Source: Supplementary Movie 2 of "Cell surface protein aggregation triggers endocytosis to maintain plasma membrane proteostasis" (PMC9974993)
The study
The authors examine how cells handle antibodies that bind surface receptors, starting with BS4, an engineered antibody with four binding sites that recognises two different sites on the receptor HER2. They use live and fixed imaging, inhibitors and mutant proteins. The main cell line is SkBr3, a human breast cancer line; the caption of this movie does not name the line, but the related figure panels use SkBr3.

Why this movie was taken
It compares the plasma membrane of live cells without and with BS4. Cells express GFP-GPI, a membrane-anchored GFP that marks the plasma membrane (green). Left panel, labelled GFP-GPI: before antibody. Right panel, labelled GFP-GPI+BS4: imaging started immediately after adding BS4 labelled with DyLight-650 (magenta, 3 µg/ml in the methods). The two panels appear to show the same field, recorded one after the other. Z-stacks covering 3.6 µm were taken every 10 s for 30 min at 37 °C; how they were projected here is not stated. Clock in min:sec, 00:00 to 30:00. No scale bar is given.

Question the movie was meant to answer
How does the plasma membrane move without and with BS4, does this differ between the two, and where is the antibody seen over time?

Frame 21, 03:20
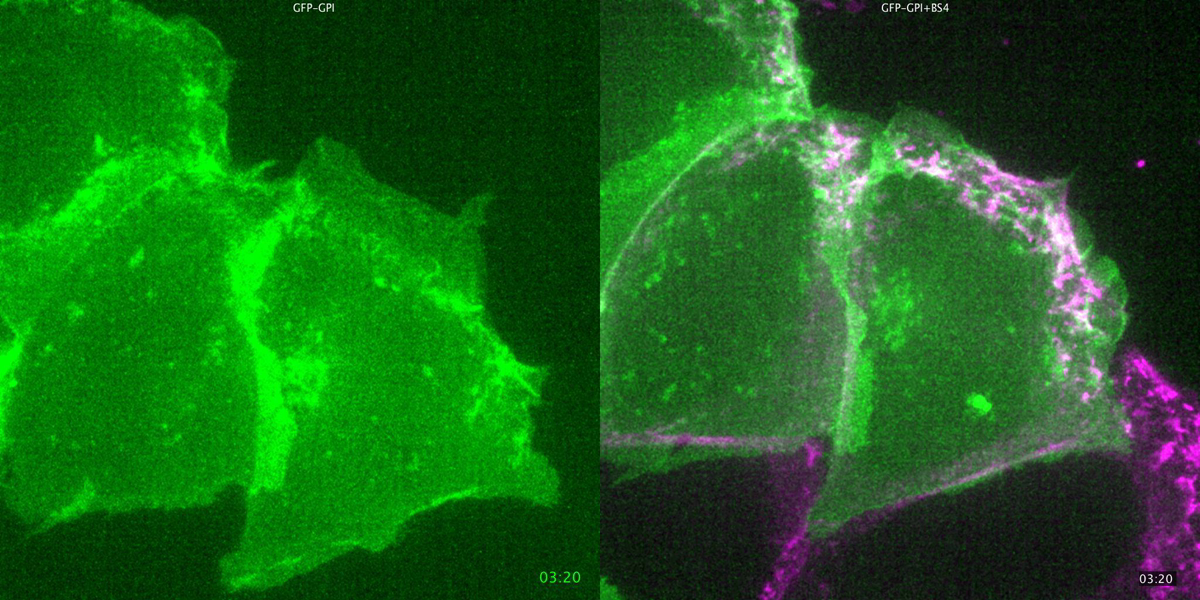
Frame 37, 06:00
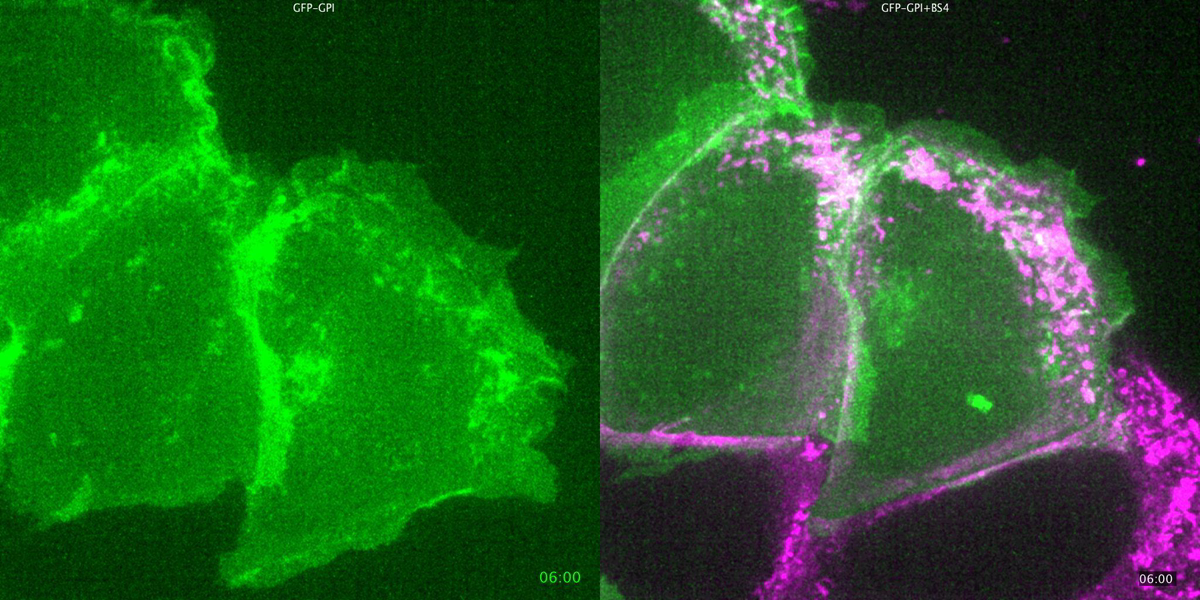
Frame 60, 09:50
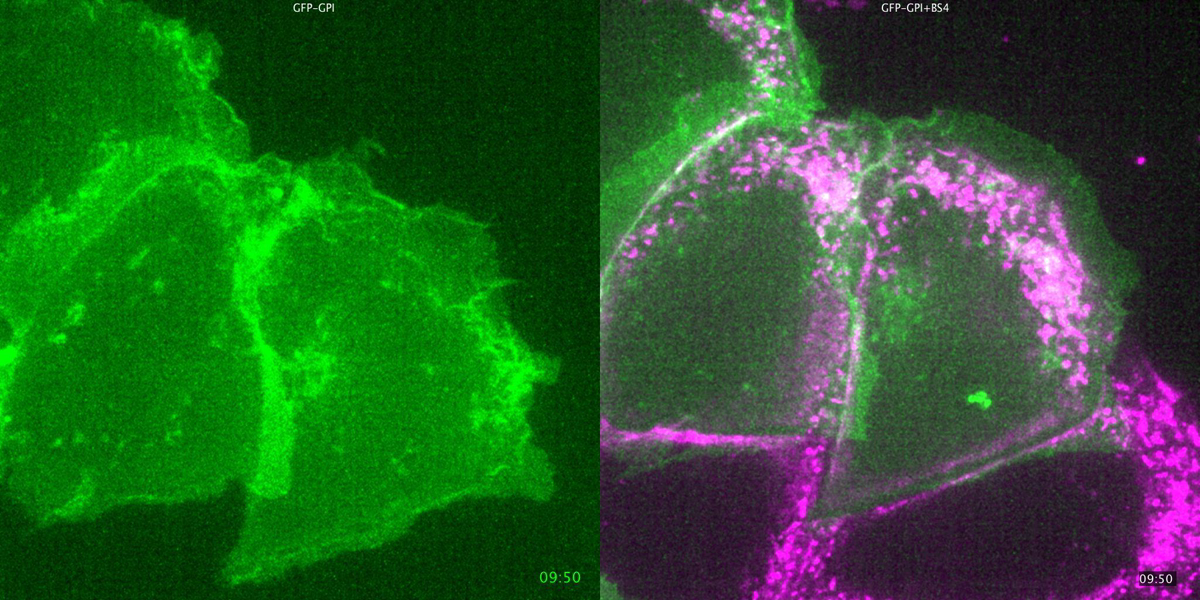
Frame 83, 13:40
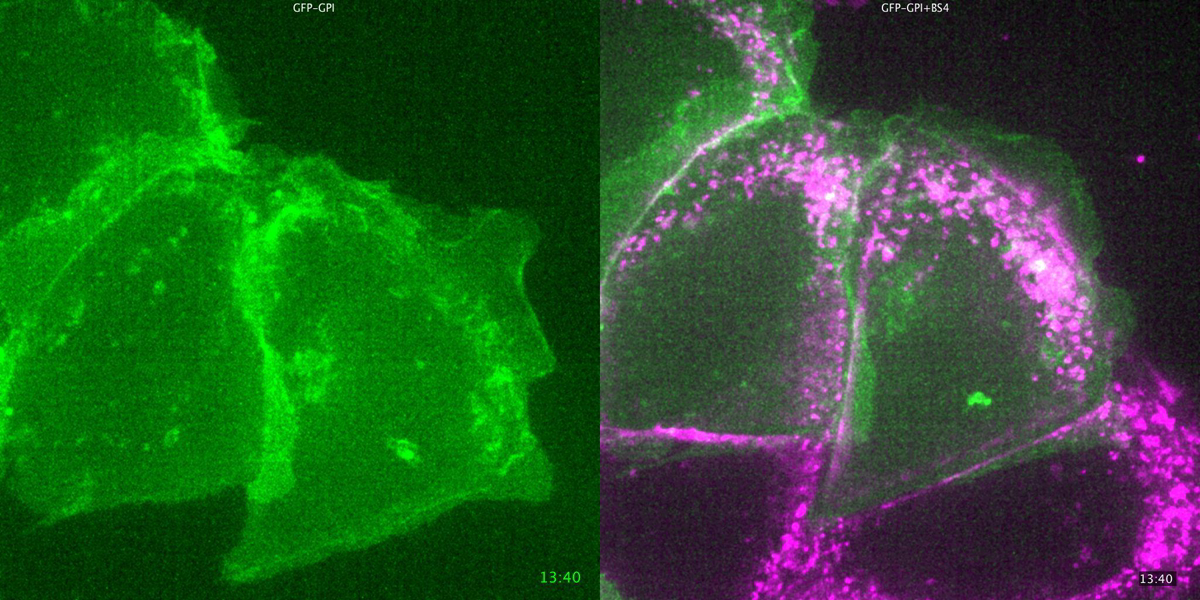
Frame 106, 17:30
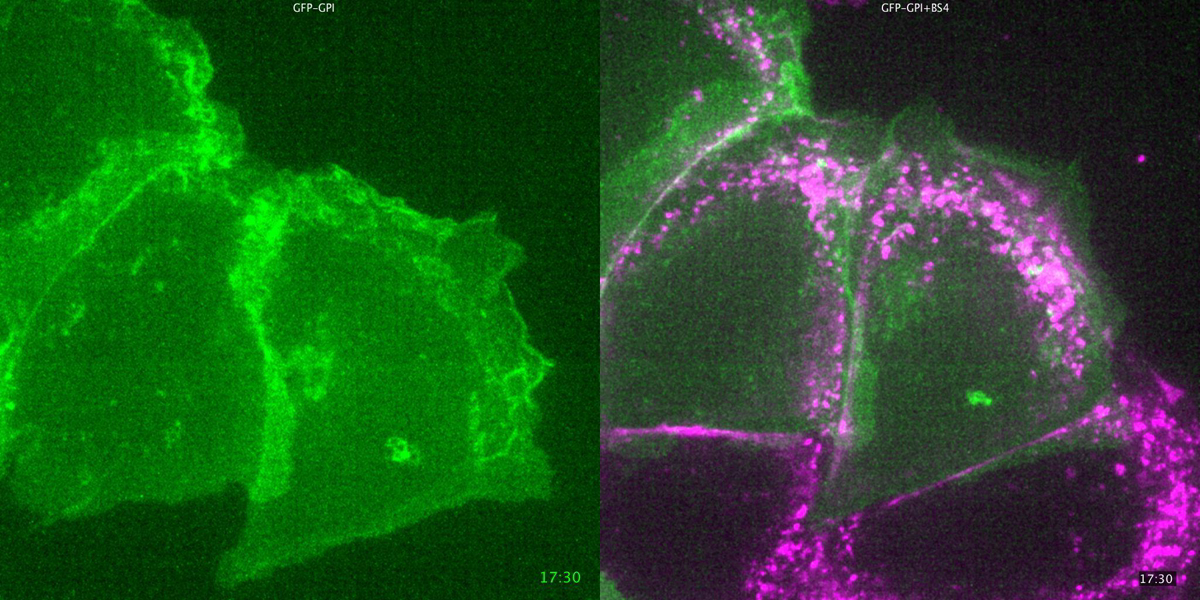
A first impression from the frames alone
Newly made lamella stays poor in BS4 for the rest of the movie although it is full of GFP-GPI. Seen: BS4 first labels the folding margin (about 01:10 to 03:20), moves inward, and each later lamella contains GFP-GPI but little BS4 through to 30:00, apart from streaks at its base. Known: monovalent, freely diffusing receptors normally re-enter a new lamella, and HER2 favours ruffles in SkBr3. Inference: crosslinking may remove almost all mobile HER2 from the leading membrane in one sweep and leave a lasting HER2-poor zone, with lipid-anchored proteins passing through. This would be a cap-like sorting process that precedes any uptake. Alternatives are depletion of free antibody, a thin single-membrane rim too dim for the display scale, or a HER2-poor membrane supply.

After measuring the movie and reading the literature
Regrown cell edge carries little crosslinking antibody
In two cells of one film, after a four-armed antibody had clumped on the cell edge and moved inwards, the thin sheets that grew out again held a general membrane marker but little antibody, as the source paper already states; a third cell region in another of its films did not show this.

What cannot be said comes first. No movie here labels HER2 apart from BS4, uses a monovalent binder with GFP-GPI, or adds a second label late. So 'HER2-poor zone' and 'sweep of almost all mobile HER2' are untested; what is seen is a sheet of membrane with GFP-GPI and little BS4.

That part is real in 2 of 2 cells scored in this field. In the right-hand cell the first lamella gains BS4, with a BS4/GFP-GPI rim ratio of 0.29-0.35 at frames 9-24. In three later extended phases it is 0.11-0.18, while the belt behind stays bright. Over neighbouring sectors, 14 of 16 extension episodes are below 0.7 of their own early value. GFP bleaching would push the ratio the other way. In the upper-left cell the margin ratio falls from 0.46-0.61 to 0.14-0.33 and stays there to 30:00.

Several measurements cut against the strong reading. The ratio climbs back to 0.32-0.34 when the edge retracts, and follows edge radius with a correlation of -0.78, so the poor state belongs to the extended sheet. The second cell's first sheet was already poor (0.09-0.12), before any visible sweep. In Movie 6, the one other margin with a membrane marker, the re-extended sheet at 09:10-15:00 carries BS4 at 44-89 grey levels, against 65-84 inside and about 8-14 outside. Movies 3 and 4 show the same cells and add no repeat.

The likeliest cause, by inference, is that clumped HER2 is carried inwards by lamellipodia and returns slowly, while lipid-anchored protein flows in. The paper's fixed cells support clumping: total HER2 follows BS4 into spots but not monotopic 39S (Fig. 3a). A related tetravalent antibody arrests HER2 in another line (PMC8213836), and another biparatopic antibody caps HER2 in this line (PMC10011572). Antibody shortage and sheets that are always HER2-poor remain open.

The paper already reports this. Its text says re-extended lamellipodia 'were now depleted of bound antibody', Fig. 2d shows it in this cell at 4:50, and Supplementary Fig. 3b shows the same field with BS4 inside the moving margin. What remains is a measurement, its duration, a second cell and one exception, which is a small addition.

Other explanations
Free antibody used up, so HER2 is present but unlabelled: about 15%. For: 3 µg/ml on a HER2-rich line, BS4 falls late. Against: haze outside the cell rises from about 9 to 19 around 09:00, though it may be out-of-focus light; Movie 6 lamella stays labelled. Not excluded without a second label.
HER2-poor membrane supply, or thin sheets always poor in HER2 without any sweep: about 18%. For: second cell's first sheet is poor (0.09-0.12), correlation with edge radius. Against: right-hand cell's first sheet had a ratio two to three times the later ones.
Too dim to display: about 4%. Against: same thin sheet gives a GFP step and, early, a BS4 step.
Bleaching, clipping or halo as sole cause: about 3%. Against: the ratio falls while the belt still rises; late null step is 0.1-0.8. Halo probably inflates, not lowers, the rim value.

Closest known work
PMC9974993 (source, opened): nearest; states and shows the same result in the same cell, without a ratio. What is left as new is only the measurement, the persistence to 30 min, the second cell in the field and the Movie 6 exception.
PMC10011572 (passages opened): biparatopic zanidatamab gives polarised HER2 caps in 10-15% of SK-BR-3 cells at 5-15 min, seen with a separate ECD1 label; same crosslinking and capping, passages read say nothing on new lamellae.
PMC8213836 (passages opened): tetravalent biparatopic 441 gives almost no HER2 FRAP recovery on BT474 in 30 s; no lamellae.
PMC5299216 and PMC8217238 (search results only): rearward bead transport on lamellipodia; oligomerised HER2 arrested.

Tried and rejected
Raw band averages mixed rim and belt glow and left the late ratio looking unchanged; replaced by the edge step. First edge finder on the second cell locked onto haze (GFP step only 2-4) and was discarded; a steepest-fall edge gave GFP steps of 51-116. Movie 6 line profile met a neighbour cell before frame 56; those rows were dropped, and fixed windows cover earlier frames. Cell-centre ratio is only a rough reference because it includes out-of-focus BS4. Movies 5 and 7 not opened (limit of five): captioned as Rac1 inhibitor without BS4, and 3D BS4 uptake.

